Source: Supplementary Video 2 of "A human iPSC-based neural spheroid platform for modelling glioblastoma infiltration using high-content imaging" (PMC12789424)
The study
The authors co-culture patient-derived glioblastoma lines (GBM1, GBM20) or non-tumour human neural stem cells (NS17) with human iPSC-derived neural spheroids that extend axons, and use imaging to measure how the cells move and whether they enter the spheroids.

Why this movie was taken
It is the axon-free condition for GBM1, a line from a primary, untreated tumour. The cells are plated alone on laminin-coated glass, with no spheroid and no drug. They are unlabelled and filmed with a Livecyte quantitative phase imager, so grey brightness is phase signal, not fluorescence. The coloured outlines are cell masks drawn by the tracking software; they are not markers, and the paper does not explain the individual colours. Single panel. Images were taken every 15 min for 24 h; the printed clock (read as hours:minutes) runs from 00:00 to 23:59. Frames are repeated in the file. No scale bar is visible.

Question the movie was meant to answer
How do GBM1 cells move on laminin when no axons are present, and does their movement have any preferred direction?

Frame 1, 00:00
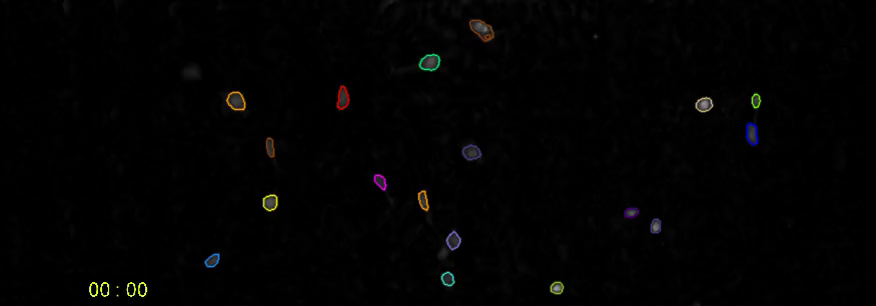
Glioblastoma cells spread through the brain individually, crawling along white-matter axons and vessel walls. Here the GBM1 cells have neither, only a uniform laminin coat on glass. In glioma cells generally, laminin binds integrins such as α6β1 and α3β1. Adhesions then form, Rac-driven actin assembly pushes out a leading process, and myosin II contraction pulls the cell body and rear forward. A uniform coat supplies grip but no obvious track, so any direction should come from the cell's own front-rear polarity, from neighbours it touches, or from an unseen gradient. The experiment asks whether such cells wander or share a heading, as a baseline for cells given axons.

At the start, fewer than twenty tracked cells sit sparsely, most of them well separated, so crowding should constrain them little. Their shapes are mixed. Some are compact, and a few of these give a strong phase signal, meaning more dry mass per area, as expected of thicker, less spread cells. Others are spindle-shaped, and a few extend a faint thin process beyond the mask, so they have probably already polarised. The masks seem to catch mainly the thick cell bodies, so thin protrusions may be missed. The long axes share no obvious orientation, but one frame cannot reveal movement.

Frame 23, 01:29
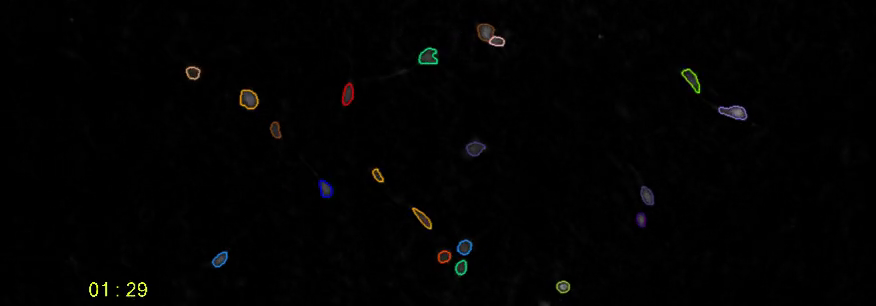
The GBM1 cells are already migrating, but each on its own schedule and heading. One formerly compact cell on the left becomes tapered and travels several body lengths obliquely inward, leaving a thin process behind. This fits a polarised cycle in which the front adheres and actomyosin pulls the rear forward. Meanwhile the compact cell at the lower edge and several others barely move, so laminin alone does not mobilise them equally.

Contact does not hold cells in place. On the right, two neighbours shift in roughly opposite directions past each other, one extending a fine process ahead. Above them, cells crowd together and then two bodies draw apart, still joined by a thin strand, either a retraction fibre or an adhesive process. Their overlap makes individual identities and the third cell's fate uncertain. Newly outlined cells on the left and in the lower cluster were already faintly visible, so they are not births. No shared heading has emerged.

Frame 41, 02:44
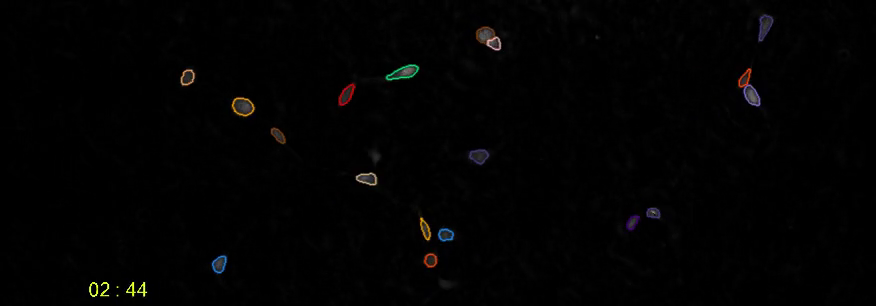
The GBM1 cells are now switching between pausing, repolarising and crawling, which makes headings changeable even on uniform laminin. The cell travelling inward from the left first became triangular, as if several protrusions competed, then elongated and glided onto a new, more sideways course, still trailing a fine process. Probably one Rac-rich front won while myosin contraction withdrew the others.

Neighbours may add local, temporary cues. The upper-central cell changes from compact to tapered and advances toward its neighbour along the thin process lying between them. On the right, one cell speeds away from the pair it had just passed, still connected by a faint strand. The small body left beside its former partner began as a lobe of that cell's mask, so it may be a process or an overlapping third cell rather than a daughter.

The compact cell at the lower edge, which I called nearly stationary, disappears, probably by leaving the field, so its stillness may have been only a pause. Net moves still point in different directions.

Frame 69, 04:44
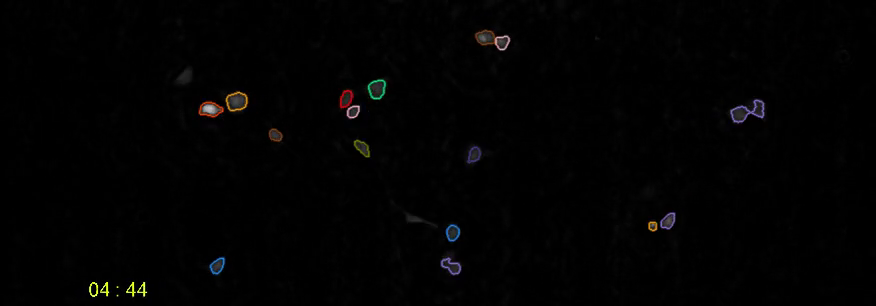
The GBM1 cells keep changing course, and several movements now bring neighbours together, so cell-cell encounters seem to shape paths more than any common heading does. A faint cell near the centre migrates toward the upper-central pair and ends beside one member, while the other member rounds up and closes in. The inward-travelling cell turns from its sideways course to follow, its long axis swinging with it. Contact or soluble cues could attract them, but chance encounters remain possible.

On the right, the cell that sped away apparently loops back to the pair, suggesting a new front formed on another side. The small body beside them stays distinct for over an hour, which favours a third cell over a process.

The central cell becomes broad and dim, then compact again, consistent with transient flattening. A thick, phase-dense cell enters from the left and covers about five body lengths in half an hour, stops for 15 minutes near a faint cell, then creeps up to a compact neighbour by 04:44. Loose attachment and drift could explain the first dash better than crawling; the slower approach looks more like adherent movement.

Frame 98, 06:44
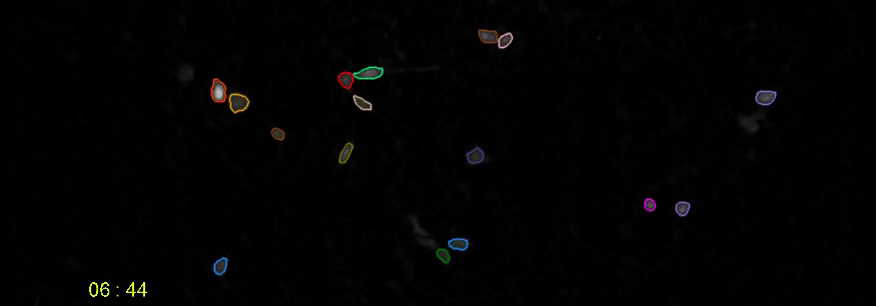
The GBM1 cells are now separating protrusion from travel: several change shape or extend processes while their bodies go almost nowhere. In the upper-central group, one cell elongates and sends a fine process several body lengths away from its neighbours, yet its body stays beside its partner. Probably the tip is exploring laminin while rear adhesions or cell contact hold the body back. Similarly, the central cell stretches obliquely, then becomes compact again almost in place.

Neighbours do not reliably attract. The faint cell that joined this group moves away, compacts, reverses and re-elongates on the other side. The inward-travelling cell stops following, compacts, and swings its long axis round as it starts back, which weakens the attraction idea.

On the right, two touching cells slide around each other and draw apart; the small third body seen beside them earlier can no longer be told apart, probably because they overlap it. Below them, the separate lower-right pair also parts, its smaller cell elongating as it moves off. In the lower cluster, a two-lobed outline resolves into two bodies, probably abutting cells. The thick cell pivots past its neighbour. No common heading appears.

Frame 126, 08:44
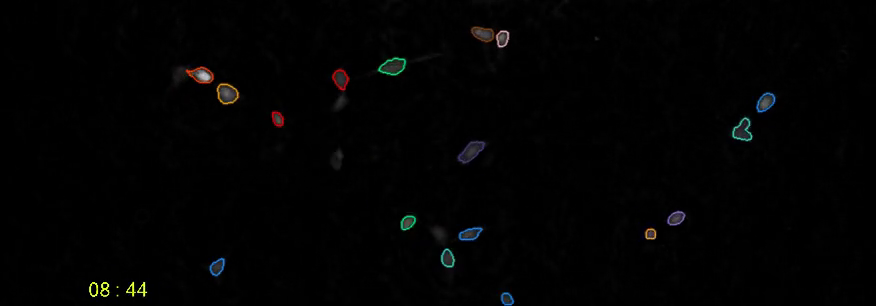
The GBM1 cells are now showing both outcomes of protrusion: some processes lead the body forward, others are abandoned. In the lower cluster, a faint cell extends a long process up and away from its neighbours. Within half an hour a spindle-shaped body has slid out along it, leaving another body behind, probably a neighbour it had overlapped. It then becomes triangular, points a process toward the cell above, but heads back toward the cluster by 08:44. The new front probably failed to hold adhesions while another took over.

The upper-central cell with the long process stays put for about an hour, then leaves its partner and advances as the process shortens. This suggests its rear anchorage gave way, refining my earlier picture of protrusion without travel.

On the right, one pair converges, touches and separates, while the lower pair approaches and turns about each other before drawing apart. The thick cell moves outward, tapering toward a faint neighbour. Sustained runs remain short, with no shared heading.

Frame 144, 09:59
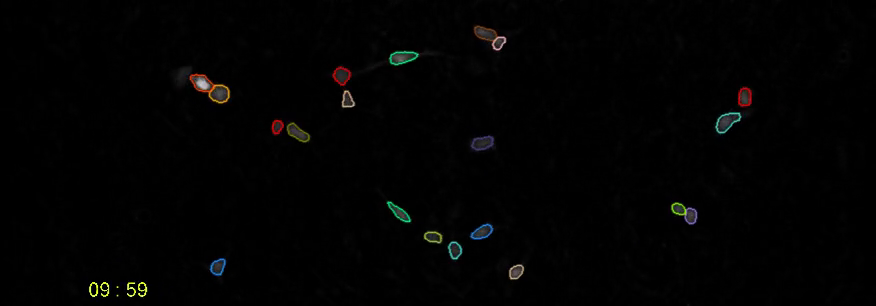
The GBM1 cells are still mixing short runs with loops and reversals, and several slow down on meeting a neighbour. In the lower cluster, the outer spindle-shaped cell goes out, becomes triangular, then turns back almost to its starting point with a process pointing a new way: lots of motion, little net displacement.

A faint cell left of centre makes one of the steadier runs, moving for about an hour until it lies beside a small cell and turns its long axis. At lower right, the small cell closes in quickly, then both stay in contact and slow. Adhesion may hold them, though touching cells have parted before.

The thick cell drops its process toward the faint neighbour and comes to rest against the opposite one, so that front failed. On the right, a cell with lobed edges looks round by 09:14, with a small faint body just beside it; the outline then takes in both and moves off as a tapered shape. The taper is therefore probably a smaller, overlapping cell rather than a trailing process.

Near upper centre, two bodies look joined by a waist; neither rounded up first, which favours contact over division. No shared heading appears.

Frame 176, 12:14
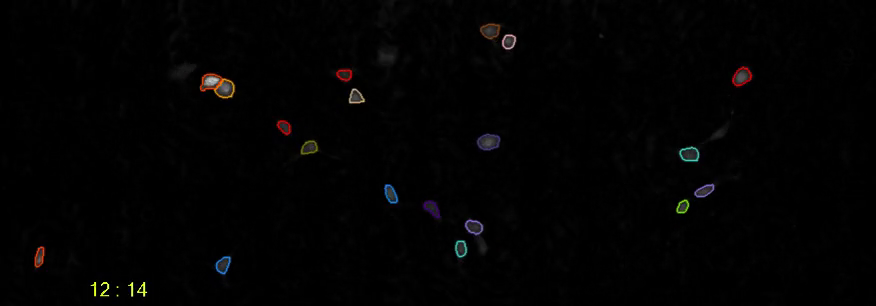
The GBM1 cells are now breaking recent contacts: the lower-right pair and the pair left of centre both part by 10:44, so most touching is brief. The thick cell and its neighbour remain together.

On the right, the tapered outline splits by 10:44 into two bodies, and the smaller one lasts to 12:14, so it was an overlapping cell. Stretched between neighbours that move in opposite directions, it grows fine processes toward both, perhaps pulled by adhesions or polarising on its own.

In the lower cluster, the outer cell darts away within 15 minutes, then hovers and becomes triangular, again consistent with competing fronts. Another runs steadily for about 90 minutes toward a neighbour.

The upper-central cell retracts its process, rounds up, then fades into a broad, dim patch. No daughters appear, so flattening, detachment or death fit better than division. A new cell enters from the left edge. Still no heading is shared.

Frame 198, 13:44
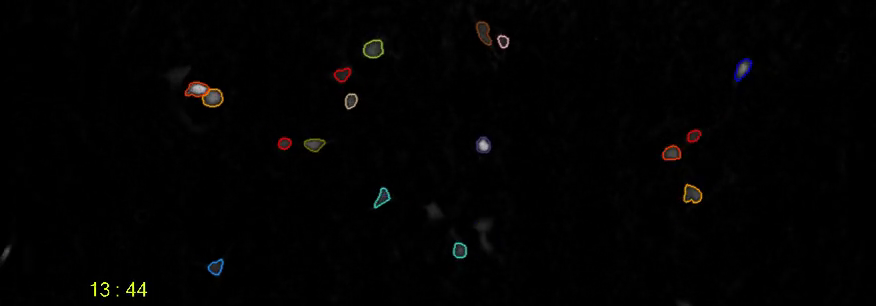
The GBM1 cells remain locally exploratory, but the central cell does something new: by 12:29 it rounds up and its phase signal concentrates, then it holds that state for at least 75 minutes, almost in place. Cells lose most adhesions and round like this before dividing, so mitosis is plausible, but no daughters have appeared and detachment or early death could look similar.

The upper-central cell that faded persists, passes through two-lobed outlines and becomes compact again. Flattening now fits best, and death or detachment looks unlikely.

On the right, the stretched cell withdraws its processes and compacts toward the neighbour below, suggesting one attachment gave way. The cell above goes outward, then returns. The lower pair comes back together under one mask, probably contact rather than fusion.

The left-edge cell rounds, re-elongates and heads back out, while the thick cell and its partner drift together. Lower-cluster bodies that lost outlines remain faintly visible. No shared heading appears.

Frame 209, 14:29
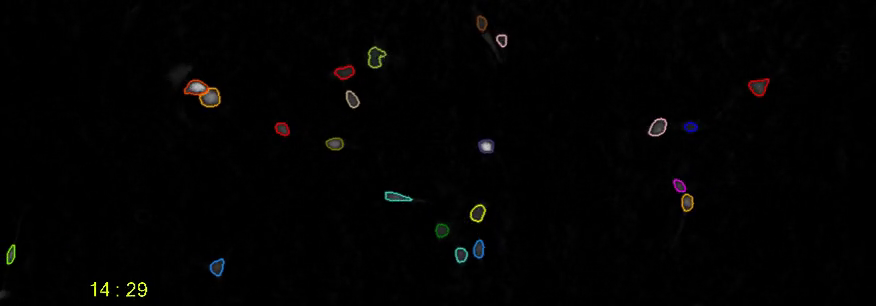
The GBM1 cells are again turning shape changes into short moves along their own axes. The triangular cell between the centre and the lower cluster swings its long axis sideways, tapers and advances behind a fine leading process, probably because one front has won over the others. Left of centre, a compact cell makes a steady run in much the same direction while its small neighbour moves off at right angles, so this is not a shared heading.

On the right, the body under one mask lengthens, narrows at a waist and resolves into two cells, with no prior rounding. That supports contact over fusion or division. The outer cell grows triangular and dimmer, as expected from spreading, as it moves away.

The central cell stays compact and phase-dense, now for about two hours without daughters. That is long for a normal mitosis, so delayed mitosis, detachment or early death gain weight. The thick pair barely moves, and the lower-cluster cells regain outlines, so they are not births.

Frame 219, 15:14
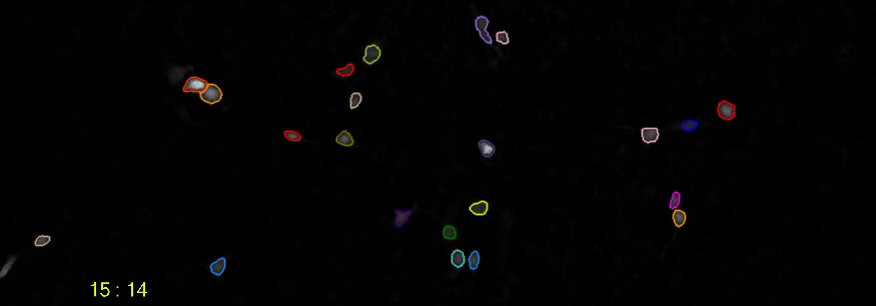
The GBM1 cells are still choosing fronts one by one, and a long process again proves a poor predictor of travel. The triangular cell above the lower cluster keeps a fine process toward its neighbours, but its body shifts mostly crosswise and becomes three-pointed by 15:14. I said one front had won; more likely several still compete.

On the right, the outer cell reverses and moves steadily inward for 45 minutes, its pointed end trailing, then rounds up. The small cell between it and its other neighbour lengthens and extends fine processes both ways. Below them, the pair travels in tandem: the lower cell moves along its leading process, opening a gap, and the upper one elongates and catches up, possibly by following or contact.

The central cell remains phase-dense but becomes angular without daughters, hinting at re-spreading and weakening mitosis further. The left-edge cell turns inward as an elongated cell enters behind it. The thick pair barely moves, and headings still differ.

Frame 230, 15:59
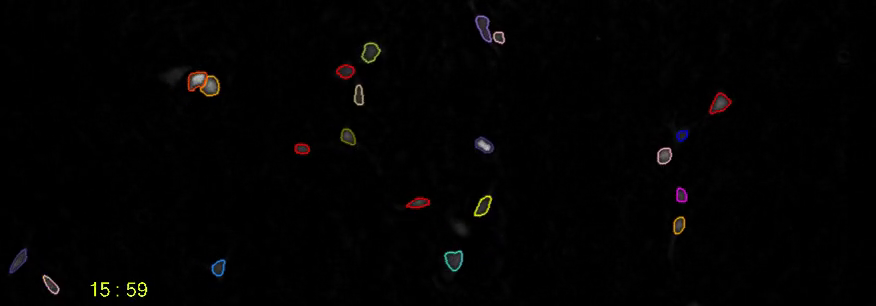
The central GBM1 cell gives its strongest hint of division yet, then loses it: at 15:29 and 15:44 its phase-dense material lies in two compact masses, but by 15:59 these have closed up into one short bar. Separated chromosomes should not rejoin, so a single dense mass that changes shape or briefly fragments is more likely than chromatin separating. No furrow or separate daughters are visible, and condensing material in a dying cell could look similar.

On the right, the inner cell turns back outward toward its neighbours with a long process trailing behind it; the process disappears by 15:44 as the body compacts, consistent with rear retraction. The small middle cell stretches toward the outer neighbour, then compacts beside the inner one, still joined outward by a faint strand. Below, the lower cell continues along its process but its partner lags, weakening my following idea.

In the lower cluster, two bodies merge into one outline, probably overlapping, while their neighbour dims, perhaps by spreading. The left-edge cell turns away from the newcomer. Headings still differ.

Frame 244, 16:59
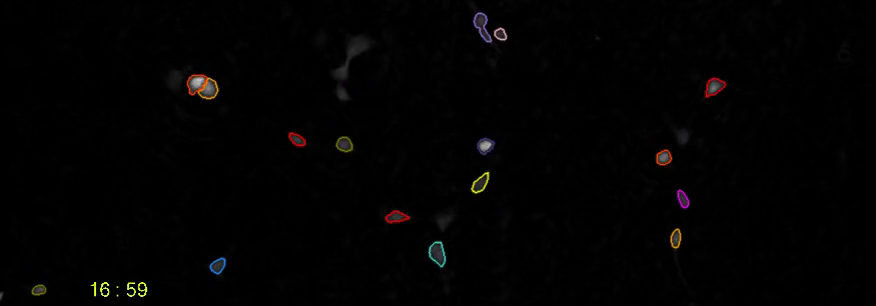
The central GBM1 cell stays undivided: its dense material remains a single compact mass from 16:14 to 16:59, in a body still rounded and almost in place. After more than four hours without daughters, mitotic arrest or early death is more plausible than a normal mitosis, though neither is proven. Interphase cells that partly lose their substrate adhesion can also round up by a similar actomyosin route (PMC10165398), so detachment stays open too.

Around it, process and body again disagree. The triangular cell thins out, then compacts with a long fine process reaching toward the cell left of centre, yet its body shifts mostly crosswise, and the process is gone by 16:59, probably retracted. Its neighbour in the lower cluster rounds up, advances toward the central cell and re-elongates.

In the upper group, the outermost cell broadens and dims, as in spreading, but stays linked to its neighbours. On the right, the lower cell keeps following its leading process and widens its lead, further weakening the following idea. Cells at the lower-left edge leave and another appears, possibly one returning. Headings still differ.

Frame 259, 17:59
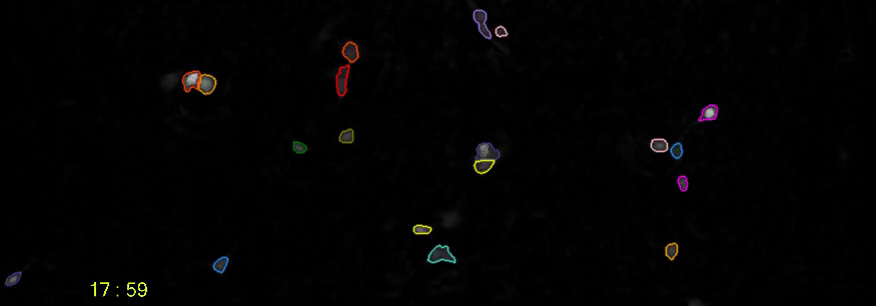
The central GBM1 cell leaves its long rounded state by 17:44, becoming irregular, and by 17:59 is broader and dimmer with a lobed rim. Its dry mass is probably spreading over more area, as in re-adhesion after failed mitosis, but blebbing or early death could look similar. I see no separate daughters. Its neighbour first broadens and dims where it is, then advances until the two touch, so overlap may exaggerate the central cell's width.

Elsewhere, protrusion leads to travel again. The triangular cell thins, points a process toward the lower cluster by 17:44, then moves along it and shortens, so this front apparently held. Below it, the body formed by the two merged outlines widens into a three-cornered shape, more likely two cells sliding over each other than one spreading.

On the right, the outer cell rounds, stretches, then by 17:59 compacts sharply, its phase signal roughly doubling as it moves inward with a pointed end toward the middle cell. Its dry mass is now packed into less area, as in cells entering mitosis or losing adhesion. The inner cell's brief hollow look at 17:14 may be a phase error, since it recovers. The lower pair separates in opposite directions, so following fails. Headings still differ.

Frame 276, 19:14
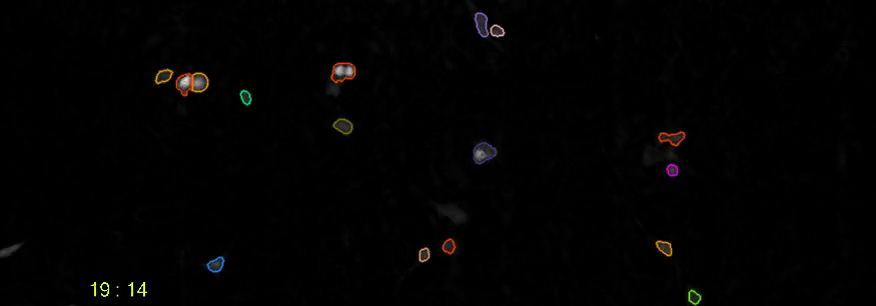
Two GBM1 cells now show clear signs of division. On the right, the phase-dense outer cell moves in to meet the middle and inner cells and is round and very dense at 18:29. By 18:44 its material lies in two equal, compact masses side by side, which dim by 18:59 into a two-lobed body. That order and pace, about 45 minutes from sharp compaction to two masses, fit mitotic rounding, chromosome separation and then spreading daughters, though the crowding neighbours hide the furrow.

The outermost cell of the upper group follows the same course half an hour later. Broad and dim at 18:14, it concentrates its dry mass within 15 minutes while still tethered by a pointed process, is round by 18:59, and holds two dense masses at 19:14. Both differ from the central cell's hours-long rounding. Separate daughters are still needed as proof. Its neighbour loses its outline but remains faintly visible.

In the lower cluster, the three-cornered body resolves into two cells that part, as expected of overlap. The central cell stays lobed with a dense spot, its neighbour no longer distinguishable. Left of centre, one cell runs steadily toward the thick pair, but no heading is shared.

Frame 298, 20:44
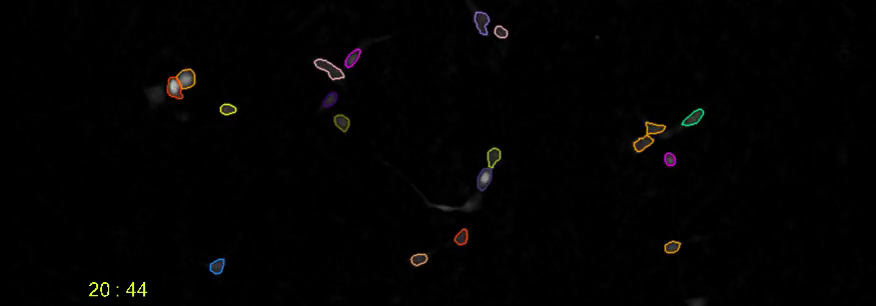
Both GBM1 divisions suspected last time now yield daughters. In the upper group, the two dense masses spread into a waisted, two-lobed body by 19:29. By 19:59 two dimmer cells are splaying apart, separate from the older neighbour below, and by 20:14 both are elongated. This fits cytokinesis, then rapid re-adhesion: the daughters repolarise in different directions, one with a process pointing outward. On the right, the crowd that held three cells resolves by 19:29 into four dim bodies, two of them lying where the dense masses were. One of these tapers and moves outward, so division fits there too.

The central cell contrasts with this. A dim body emerges from its side at 19:29 and separates by 20:44, while the dense body stays compact. Such unequal partners favour its previously hidden neighbour over a daughter, though a failed or asymmetric division remains possible.

In the lower cluster, two faint cells that had merged draw out into a curved shape many body lengths long. One end moves toward the central cell; by 20:44 a second thick stretch stands apart from it, so this is probably one cell leaving while its partner trails a long tail, not a single process. Headings still differ.

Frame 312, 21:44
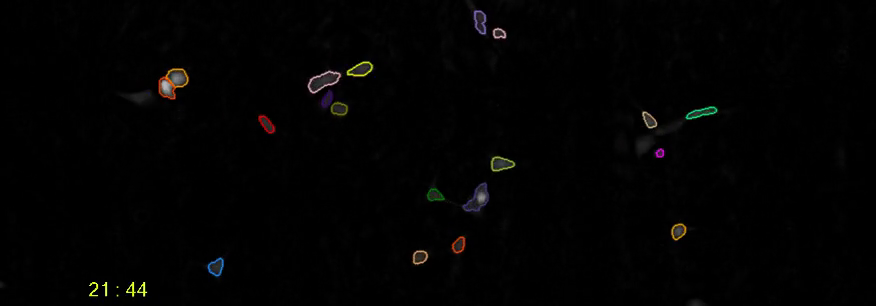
The GBM1 cells are still steering by switching fronts, and the small cell left of centre shows it cleanly: it runs away from the thick pair toward the upper group for about 30 minutes, then turns sharply toward the lower field and elongates along its new course by 21:44. With no neighbour touching it, the turn probably reflects internal repolarisation.

In the lower cluster, the thick stretch of the curved shape is confirmed as a second cell. It moves off, becomes triangular and retracts its long tail, still joined by a fine strand to the dim body beside the central cell. Such a strand may be a retraction fibre or a process gripping its neighbour. The central cell stays phase-dense as its upper partner tapers outward and leaves.

The outer daughter of the upper-group division loses its outward process, swings its axis and comes back toward its sister, so its first heading did not persist. On the right, the outer daughter of the division there stretches thin but barely advances, while a neighbour dims, perhaps by flattening. Headings still differ.

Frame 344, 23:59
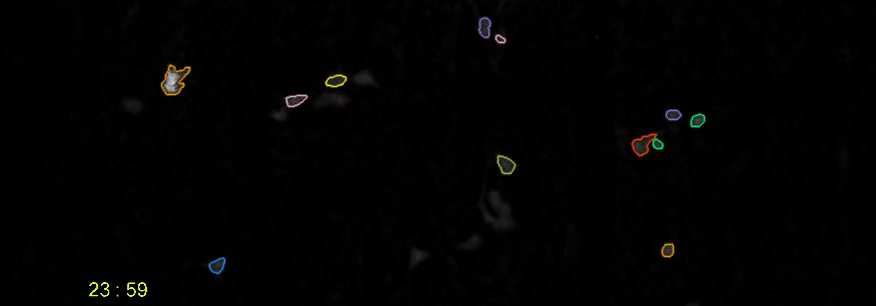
The GBM1 cells end the day still looping. One enters at the lower-left edge, travels several body lengths inward, swings round and leaves near where it came in within two hours. The small cell left of centre abandons its last heading, moves back outward, then returns until it nears a cell coming from the upper group. On the right, the stretched outer cell simply shortens, as if one end let go, while a neighbour turns its long axis and moves toward it.

The central cell loses its dense spot by 22:29 as the triangular cell crawls in beside it, leaving a broad, dim, lobed group. Flattening after prolonged rounding, perhaps mitotic slippage, fits best, but overlap hides whether it divided or died. The thick pair comes under one ragged outline by 23:59, more likely contact than fusion.

Over 24 hours, uniform laminin supports motility but no common direction: fronts form, fail and are replaced, and most neighbours redirect cells only briefly. Half-hour moves pooled over the day spread evenly in all directions, with no significant shared heading or axis, though one small field cannot exclude a weak bias.

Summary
GBM1 cells on uniform laminin crawl individually. In glioma cells generally, integrin adhesion, Rac-driven protrusion and myosin contraction drive this cycle; none was imaged here. Sparse cells start with mixed shapes and orientations (00:00) and are migrating on separate schedules by 01:29. From 02:44 they repeatedly pause, change shape and repolarise. Some processes lead the body forward; others are withdrawn or extend while the body stays put (06:44, 08:44). Loops and reversals recur, though a few cells run steadily for one to two hours. Neighbours meet, slow and usually part (10:44), but two pairs do not: a thick pair left of centre, together from mid-movie, and a nearly stationary pair at the top edge, side by side all day. A central cell rounds at 12:29, stays compact for about five hours, becomes lobed by 17:59 and loses its dense spot by 22:29. Two other cells compact, form two dense masses and apparently divide: one on the right (17:59 to 19:29) and one in the upper group (18:29 to 20:14), with daughters quickly spreading and elongating. At 23:59 the cells remain scattered, with no evident collective migration.

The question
The movie answers the question for this field. It clearly shows how the cells move: singly and intermittently, with frequent turns and repolarisation. Headings last briefly: after one 15-minute move, 60% of the next moves stay within 45° and 7% reverse, but from one hour to the next cells continue (32%) and reverse (30%) about equally. Motility also varies widely, since one cell in the lower left ends almost where it began while others travel many body lengths. There is no detectable preferred direction or axis: half-hour moves spread evenly (axial alignment 0.06 on a scale of 0 to 1, p = 0.61). The same measurement on the matching axon movie gives 0.45 (p < 0.001), along the axons, so strong guidance would have been seen; outlines there may include some spheroid material. This fits internally generated polarity, modified briefly by contacts. However, one small field, lost or reassigned outlines and frame-to-frame registration jitter cannot exclude a weak bias. Replicate fields would be needed.

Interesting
1. The central cell's prolonged rounding without confirmed daughters (12:29 to about 17:44) contrasts with two cells that went from sharp compaction to two masses in about 45 minutes each. Its two dense masses at 15:29 to 15:44 closed up again by 15:59. Arrested cells can either slip out of mitosis undivided or die (PMC3006339), and partial loss of adhesion can also round an interphase cell (PMC10165398). Confidence in the contrast is high, in its cause low. Labelled histone, a cell-cycle reporter and a death dye would separate these.

2. The lower-left cell, outlined near the same place throughout, changes shape but barely travels. This could be a stable low-motility state, strong adhesion or poor health. Confidence in low net displacement is fairly high, since its shifts stay within a body length. Longer tracking with adhesion and actin reporters, then staining for cell state, could test this.

3. Two associations last while most contacts break: the thick pair drifts slowly outward together by about two body lengths from 09:59 to 23:59, and the top-edge pair stays adjacent for 24 hours with little movement. Adhesion, overlap, engulfment or simply low motility are possible; confidence in persistent association is high, in mechanism low. Two-colour mixed cultures with cadherin perturbation and confocal imaging would distinguish them.

